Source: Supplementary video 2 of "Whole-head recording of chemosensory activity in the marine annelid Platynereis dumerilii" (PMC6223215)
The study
The authors hold early juveniles (about 6 days old) of this marine worm in a microfluidic trap without anaesthetic, head exposed to flowing seawater, and image calcium across the head while chemical stimuli (1-butanol, amyl acetate, glutamate or sucrose, 10 µM) and seawater-only flow controls are delivered.

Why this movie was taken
It is an example recording of the lateral region, a paired area between the palpal and cirral cell masses. The label "lat" and its two lines mark it on the right of the image. GCaMP6s is expressed ubiquitously from injected mRNA (greyscale, brighter when calcium rises); muscles and neurites can also give signals. One panel, apparently a single horizontal confocal plane. In the study each plane was imaged at 1 Hz; stimuli and flow controls lasted 15 s each, separated by 20 s rests. The file plays at 5x speed. The stimulant, its timing in this clip and the scale are not given; no clock is printed.

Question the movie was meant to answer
Does calcium change in cells of the lateral region during the recording, and if so when and in which cells?

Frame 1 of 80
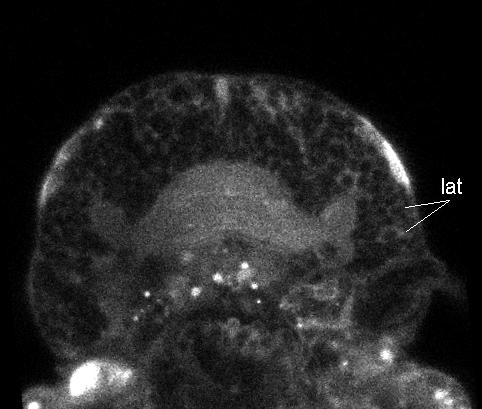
The juvenile's head is a chemosensory brain in miniature. Sensory neurons sit near the surface, and in annelids such cells typically send a dendrite to the cuticle and an axon into the central neuropil, where their signals reach interneurons and motor circuits. Here the neuropil forms the broad, evenly fluorescent arch, rich in fine processes, and the packed cell bodies around it appear as thin rings of cytoplasm around dark nuclei, as expected if GCaMP6s is largely excluded from them.

When a chemical depolarises a sensory neuron, calcium normally enters through voltage-gated channels and GCaMP6s brightens, decaying over seconds. The experiment asks whether lateral cells, between the palpal and cirral masses, do this, and whether any rise follows a chemical or merely flow; no stimulus is marked yet.

At present the marked lateral cells are dim, close to their neighbours, consistent with low resting calcium, though one frame cannot establish a baseline. The bright strips along both anterolateral edges of the head, and the bright spots behind the neuropil and near the head's base, could reflect high calcium, more reporter or autofluorescence. Only change over time will separate these, and muscle contraction could mimic it by moving cells through the plane.

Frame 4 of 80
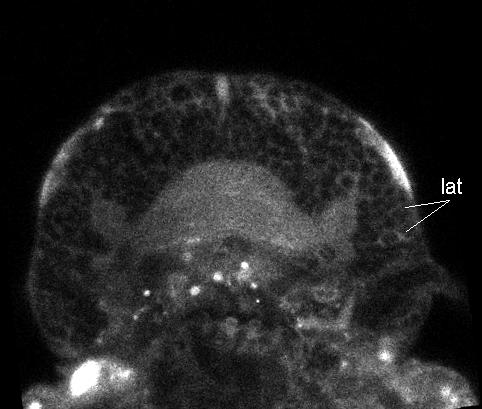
The lateral cells remain quiet. Those near the lower pointer still show as faint rings, with no brightening that outlasts the flicker between frames. At the clip's probable rate of about three frames per second, this covers only about one second, so it begins to establish a baseline but says nothing yet about their chemical sensitivity.

What changes is probably the worm's posture. Unanaesthetised, it can still flex its head muscles and shift the tissue slightly through the optical section. The fine fibres across the neuropil arch fade, short streaks emerge along its posterior border, and cell rings nearer the front of the head sharpen, all together. Such a mixed change fits a new depth better than a shared calcium rise, although active neurites could contribute to the posterior streaks.

The strips along the head edges and the bright spots behind the neuropil stay nearly constant, making a brief calcium transient in them less likely; reporter abundance, autofluorescence or sustained calcium remain possible.

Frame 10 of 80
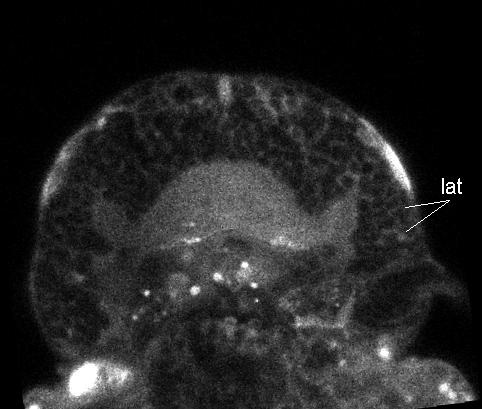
The lateral cells still show no calcium rise. The rings of cytoplasm near the lower pointer stay faint, coming into and out of definition from frame to frame. At about three frames per second, the quiet baseline now spans about three seconds, and no stimulus is marked yet.

The clearest change is in thin processes, neurite bundles or muscle, along the posterior border of the neuropil. They brighten together on both sides of the midline by roughly a quarter to a third and stay bright through most of the interval. Cell outlines at the front of the head and beside the lateral cells keep nearly the same pattern, so a further depth change is unlikely to be the whole cause, and calcium activity in these fibres is the better reading. The large ringed cell or cells behind the neuropil fade smoothly over the same seconds, through falling calcium or local movement.

At the opposite side of the head, a small patch well behind the level of the lateral cells brightens abruptly at frame 9 and is still raised at frame 10. It looks like a spontaneous calcium transient, since it comes before any marked stimulus.

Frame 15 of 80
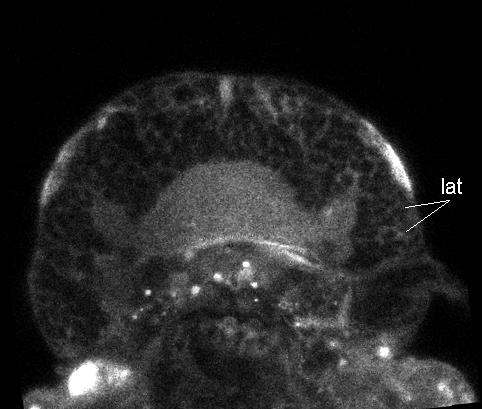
A fibre system just behind the neuropil lights up abruptly. The short streaks there fade over about four frames, then within one frame (about a third of a second) a continuous bright arc crosses the midline, splitting into strands toward the labelled side. Its long, smooth strands and sudden onset suggest muscle fibres flooding with calcium as they contract, though a commissural axon bundle or fibres pulled into the optical section could look similar. The neuropil's lateral arm and nearby cell outlines change shape at the same moment, supporting contraction, while the bright spots behind the neuropil barely move, arguing against a large shift of the whole head.

A small patch in that lateral arm brightens by about a third from frame 13 to 15, perhaps neurite activity. The opposite patch that flashed at frame 9 fades back over the same frames. The lateral cell bodies stay faint rings, so no sensory response is evident there yet. No stimulus is marked when the arc fires, so its trigger is unknown; in a companion recording fibres at the back of the neuropil also brighten shortly before the butanol label, which suggests that they do not need the odorant.

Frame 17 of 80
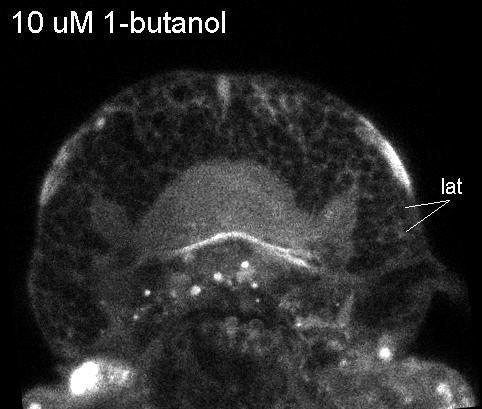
The worm is now being exposed to 1-butanol: the stimulus label appears at frame 16, so the earlier quiet frames serve as the pre-stimulus baseline. Within the first half second or so of the marked stimulus, the lateral cells have not brightened. The rings near the lower pointer instead lose definition. Odorant may still be arriving, or calcium has yet to build up enough to show; it is too early to call these cells unresponsive.

The fibre system behind the neuropil lit up one frame before the label, so butanol probably did not trigger it, unless the label lags delivery. It peaks at frames 16 and 17, extends toward the unlabelled side, and its midline rises into a shallow peak while the bright spots behind it barely move. Contracting muscle could reshape it this way. However, cell outlines beside the lateral cells change their pattern at the same time, so a small local displacement probably contributes, and the fibres' identity remains unsettled. The small patch in the neuropil's lateral arm is already fading.

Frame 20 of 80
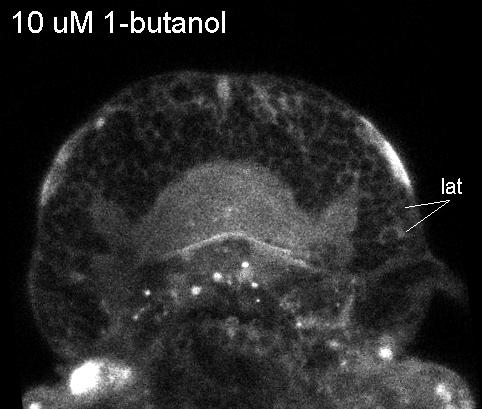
A little over a second into the marked butanol exposure, one lateral cell is starting to respond. The ring of cytoplasm beside the lower pointer, barely visible at frame 17, emerges over frames 19 and 20 with a brighter spot at its edge, and by frame 20 just exceeds its pre-stimulus flicker. Odour-evoked calcium entry could do this, but similar rings came in and out of focus before the stimulus, so the brightening must persist or grow to count.

Near the opposite edge of the head, the patch that flashed at frame 9 brightens again at frame 19, to about the same height. Having fired before butanol, it cannot be counted as a response to it. A spot near the midline of the neuropil brightens over the same frames, probably active neurites.

Meanwhile the arc behind the neuropil dims steadily while keeping its course and midline peak, and the spots behind it hold their brightness. Sudden onset followed by a smooth fade, falling by half in about five frames or a second and a half, fits a decaying calcium transient better than drift. Its unchanged shape during the fade gives no sign of muscle relaxing, so axons remain possible.

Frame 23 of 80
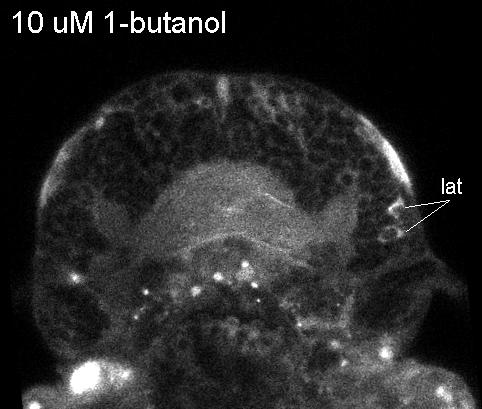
The lateral cells now respond: calcium rises in at least two of them about one and a half to two seconds after the butanol label appeared. Both begin within a frame of each other, at frames 20 to 21, but the cell at the upper pointer climbs faster, passing half its full rise by frame 23, while the lower ring strengthens more gradually. The tissue between them and the neuropil brightens only slightly, so focus cannot account for the rise. Butanol receptors probably depolarise them and open calcium channels, though flow remains an alternative until a seawater control is seen. The lower cell is brightest toward the head surface, perhaps where a sensory dendrite leaves the soma.

A thin fibre in the anterior neuropil on the labelled side brightens over the same frames, starting at frame 20 to 21 and nearing its full height by frame 23. It could be the axon of a responding cell or of one downstream; no continuous connection to the lateral cells is visible in this plane.

The patch on the opposite side jumps much higher at frame 22, together with the midline neuropil spot. It lies farther back than the lateral cells and fired before butanol, so it is probably a spontaneously active cell or neurite. The posterior arc keeps fading as the lateral cells brighten, so its activity follows a separate time course.

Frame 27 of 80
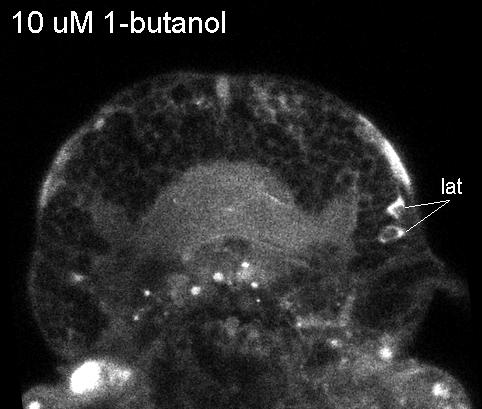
The lateral cells keep accumulating calcium about three and a half seconds into the marked butanol exposure. The cell at the upper pointer brightens and fills out, then levels off by frame 27, although its brightest part reaches the top of the display range and could hide a further rise. The ring at the lower pointer climbs steadily, doubling its rise between frames 23 and 27, still brightest toward the head surface. A signal that builds over seconds suggests maintained depolarisation, with calcium entering faster than pumps remove it, though slow GCaMP6s kinetics would smooth the rise. Its delayed start could reflect odorant delivery, and flow sensitivity remains untested here.

The thin anterior neuropil fibre holds the raised level it reached as the lateral cells rose, so its signal is sustained like theirs rather than brief. That makes it a candidate for an axon in the same pathway, without showing a connection.

The spot on the opposite side peaks at frame 24 and then fades by about half within three frames, while the labelled cells strengthen. Such a brief transient differs from their sustained response. The arc behind the neuropil has nearly gone.

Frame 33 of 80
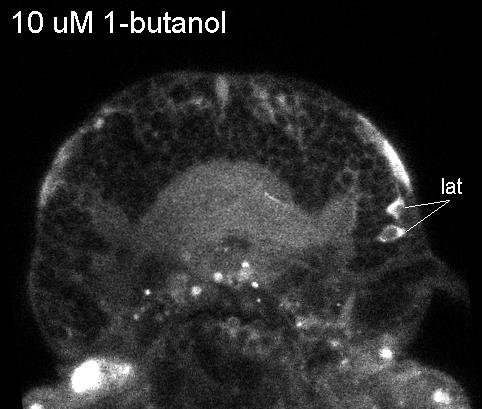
The two lateral cells hold high calcium while butanol is still marked, but they are not yet in the same phase. The upper cell stays on its plateau, with only a hint of narrowing by frame 33; part of it is at the top of the display range, so a small peak or early fall could be hidden. The lower cell, bright around its dark nucleus, is still climbing slowly, gaining about another quarter of its full rise between frames 27 and 33. A plateau suggests that calcium entry and removal have come close to balance, with slow GCaMP6s decay helping to hold the signal up.

The label has now lasted 18 frames, about five and a half seconds at roughly three frames per second.

The opposite spot fades out by about frame 31 and the posterior arc is almost gone, so neither shares the lateral cells' sustained response. The thin anterior neuropil fibre does: it keeps nearly constant brightness alongside them while both transients die away. It may therefore carry their output or belong to a cell they drive, though no continuous link appears in this plane.

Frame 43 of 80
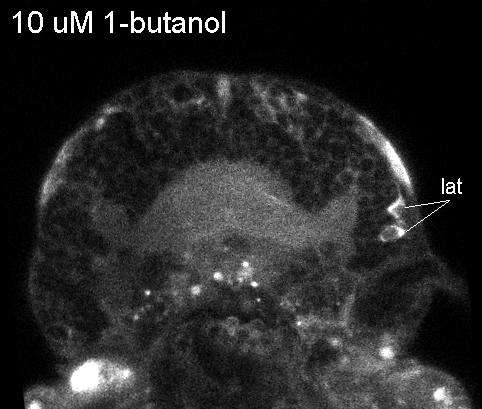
Both lateral cells pass their peak and begin a slow, parallel decline. The lower cell reaches its maximum around frames 34 to 39, then both fall to just under nine tenths of their full rise by frame 43. The lower cell stays a bright ring, strongest at its edge toward the head surface. The upper cell's main lobe thins, while a strand of cytoplasm between the two cells strengthens, giving the pair a zigzag outline. That strand may belong to a third, slower cell or process, or may have entered the plane as the tissue shifted slightly forward. The plateau lasted about five seconds, and the decline begins about eight seconds into the label, so calcium entry is probably starting to wane.

The label has now lasted 28 frames, which fits a 15 s pulse still in progress at about three frames per second.

The thin anterior neuropil fibre stays bright through frame 39 and then weakens as the lateral cells turn down, so it follows their response in both directions. At frame 41 a small cell or process near the front of the head on the labelled side flashes within about one frame and begins to fade, a brief transient unlike theirs.

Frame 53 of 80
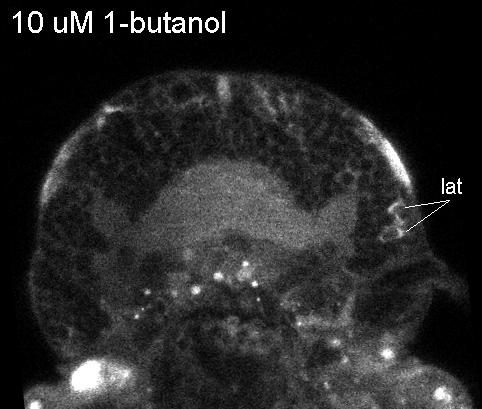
The two lateral cells are now clearing their calcium while the butanol label is still on. Both dim together, from nearly nine tenths of their full rise at frame 43 to less than half at frame 53. By then the lower cell is a thin, broken ring, still brightest toward the head surface, and the upper a fainter zigzag whose strand beside the lower cell fades more slowly. The spots behind the neuropil hold nearly steady, arguing against general bleaching.

Calcium removal by pumps and exchangers now probably exceeds entry, with GCaMP6s decay slowing the visible fall. At about three frames per second this happens roughly eight to eleven seconds into a marked 15 s pulse, so adaptation of receptors or channels is the likelier cause; odorant leaving before the label ends cannot be excluded.

The thin anterior neuropil fibre fades over the same frames, losing most of its extra signal while the neuropil around it changes little. Having risen, held and fallen with the lateral cells, it probably shares their pathway, although a shared response to butanol without a direct connection would look the same. The small spot at the front of the head fades back within about eight frames of its flash.

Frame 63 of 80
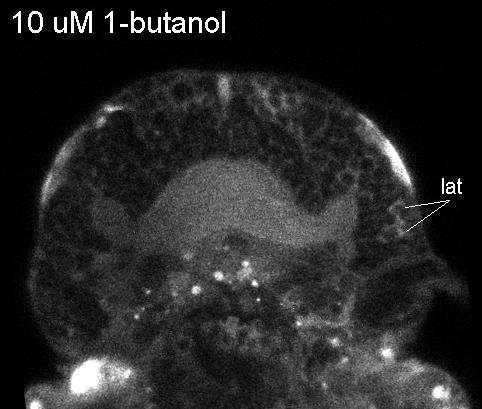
The two lateral cells are nearing the end of their response, with calcium draining steadily and in parallel from both. The fall runs from just under half of their full rise at frame 53 to about a sixth at frame 63, with no second rise or sudden drop. By the end the lower cell's ring is almost as faint as its neighbours. What remains of the zigzag is increasingly the strand between the two cells, which fades more slowly than either. The spots behind the neuropil stay bright.

Such a smooth shared decline fits pumps and exchangers clearing calcium after entry has dropped. Each cell halves in about seven frames, roughly two seconds, which is slower than the opposite spot's earlier decay in the same head and slower than the calcium-release rates of 1 to 5 per second given for this class of sensor at 20 °C (PMC5138832). The indicator alone therefore does not set the pace; lingering calcium or weak residual entry probably does. The butanol label is still on.

The opposite spot flickers again, weakly, at about frames 54, 57 and 60, while the labelled cells only decline, which supports independent, spontaneous activity there.

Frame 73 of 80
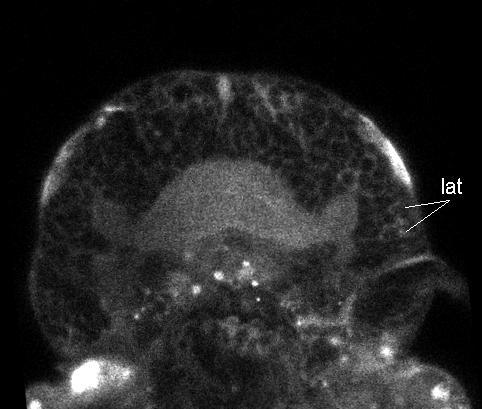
The lateral cells return almost to rest as the butanol exposure ends, with no second rise. The stimulus label disappears between frames 64 and 65, having lasted 49 frames; as a 15 s pulse, that makes frames about 0.3 s apart. Both cell bodies fall from about a sixth of their full rise at frame 63 to within a few per cent of baseline by frame 73. A faint strand between them lingers above its earlier level. The cells' decline began about seven seconds before the marked offset, much longer than the roughly one and a half seconds by which the response lagged label onset. If the label marks delivery, this favours adaptation over washout.

Between frames 71 and 72, a thin strip lights up along the front border of the dark oval compartment behind the lateral cells, peaking at frame 73. The border shifts only slightly as it appears, so a contracting muscle fibre is a likely but unproven source. In a companion recording the corresponding border lights up several frames before butanol is marked, so such events do not need the odorant or its removal.

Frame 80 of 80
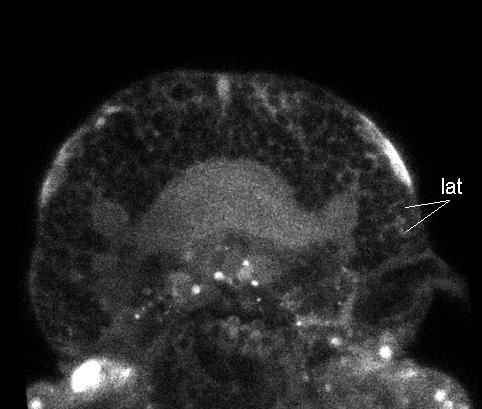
The fibre along the front border of the dark compartment loses its calcium signal. Its bright strip falls by more than half within two frames of frame 73 and is nearly gone by frame 78, leaving a dim, broader band, in roughly a second and a half. If it is muscle, falling calcium would let it relax, but the border changes shape only slightly, so contraction is inferred mainly from the sudden flash and movement out of the plane may cause part of the fade.

The lateral cell bodies stay at rest, with no sign of an odour-off response. Only the faint strand between them remains above its early level, perhaps from slow calcium clearance in another process or from the tissue's gradual shift. The opposite spot flickers again at about frames 75 to 78, well after butanol, as it did before it.

Over the movie, two lateral cells rose after butanol onset, held a plateau of about five seconds and began declining well before the label ended. At about 0.3 s per frame this favours adaptation, though the odorant concentration at the head is not shown. Without a seawater pulse here, flow sensitivity cannot be excluded.

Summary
The juvenile's head senses chemicals through surface neurons whose axons typically feed the central neuropil. When a stimulus depolarises such a cell, calcium enters and GCaMP6s brightens. Here the marked lateral cells stayed quiet through frame 19. A fibre arc behind the neuropil, muscle or axons, lit up abruptly at frame 15, one frame before the butanol label, and faded by about frame 33. Two lateral cells began to rise at frames 20–21. The upper climbed faster and levelled off by frame 27; the lower peaked around frames 34–39. Both declined from about frame 42, fell below half by frame 53 and were nearly at rest by frame 73. A thin fibre in the anterior neuropil rose, held and faded with them. The label lasted 49 frames (16–64). As a 15 s pulse this gives about 0.3 s per frame, and the companion recordings agree: 49 labelled frames at the same playback speed, 16 at three times that speed. A probable muscle fibre bordering the dark compartment behind them flashed at frames 72–73 and faded by frame 78.

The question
Yes: calcium rises in at least two lateral cells on the labelled side, and the movie shows this clearly. Both are faint before the stimulus, bright at frame 27, below half at frame 53 and at rest by frame 80. The rise begins four to five frames, about one and a half seconds, after butanol onset and far exceeds any change in neighbouring tissue. A strand between the two cells brightens and fades more slowly; it may be a third cell or tissue shifting into the plane. The movie only partly answers what causes the rise. The timing supports butanol, but one pulse without a seawater control cannot exclude flow. A matching response on the opposite side was not established in this plane.

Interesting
First, the two cells start almost together, but the upper rises faster, and both then decline in parallel from about seven seconds before the label ends. Adaptation is favoured, since the response lagged label onset by only about one and a half seconds, but the odorant may have left early. I am confident of the sequence, less of its cause. Tracer dye in the flow and pulses of varied length would test this.

Second, a thin fibre in the anterior neuropil on the labelled side follows the lateral cells' time course closely. It could be an axon of these cells, of a downstream neuron, or of another butanol-sensitive cell. The match is clear, the connection is not. Volumetric imaging or labelling single lateral cells would trace it.

Third, a spot on the opposite side flashes at frame 9, before butanol, again at frames 19 and 22, and weakly near frames 54–60 and 75–78. It is probably a spontaneously active cell or neurite rather than a paired responder, although its largest flash falls during butanol. The posterior arc also precedes the label, and in a companion recording similar posterior fibres and the compartment border brighten before butanol, so these too need not be odour responses. Repeated butanol and seawater pulses, with a muscle-specific reporter for the fibres, would separate spontaneous from evoked events.

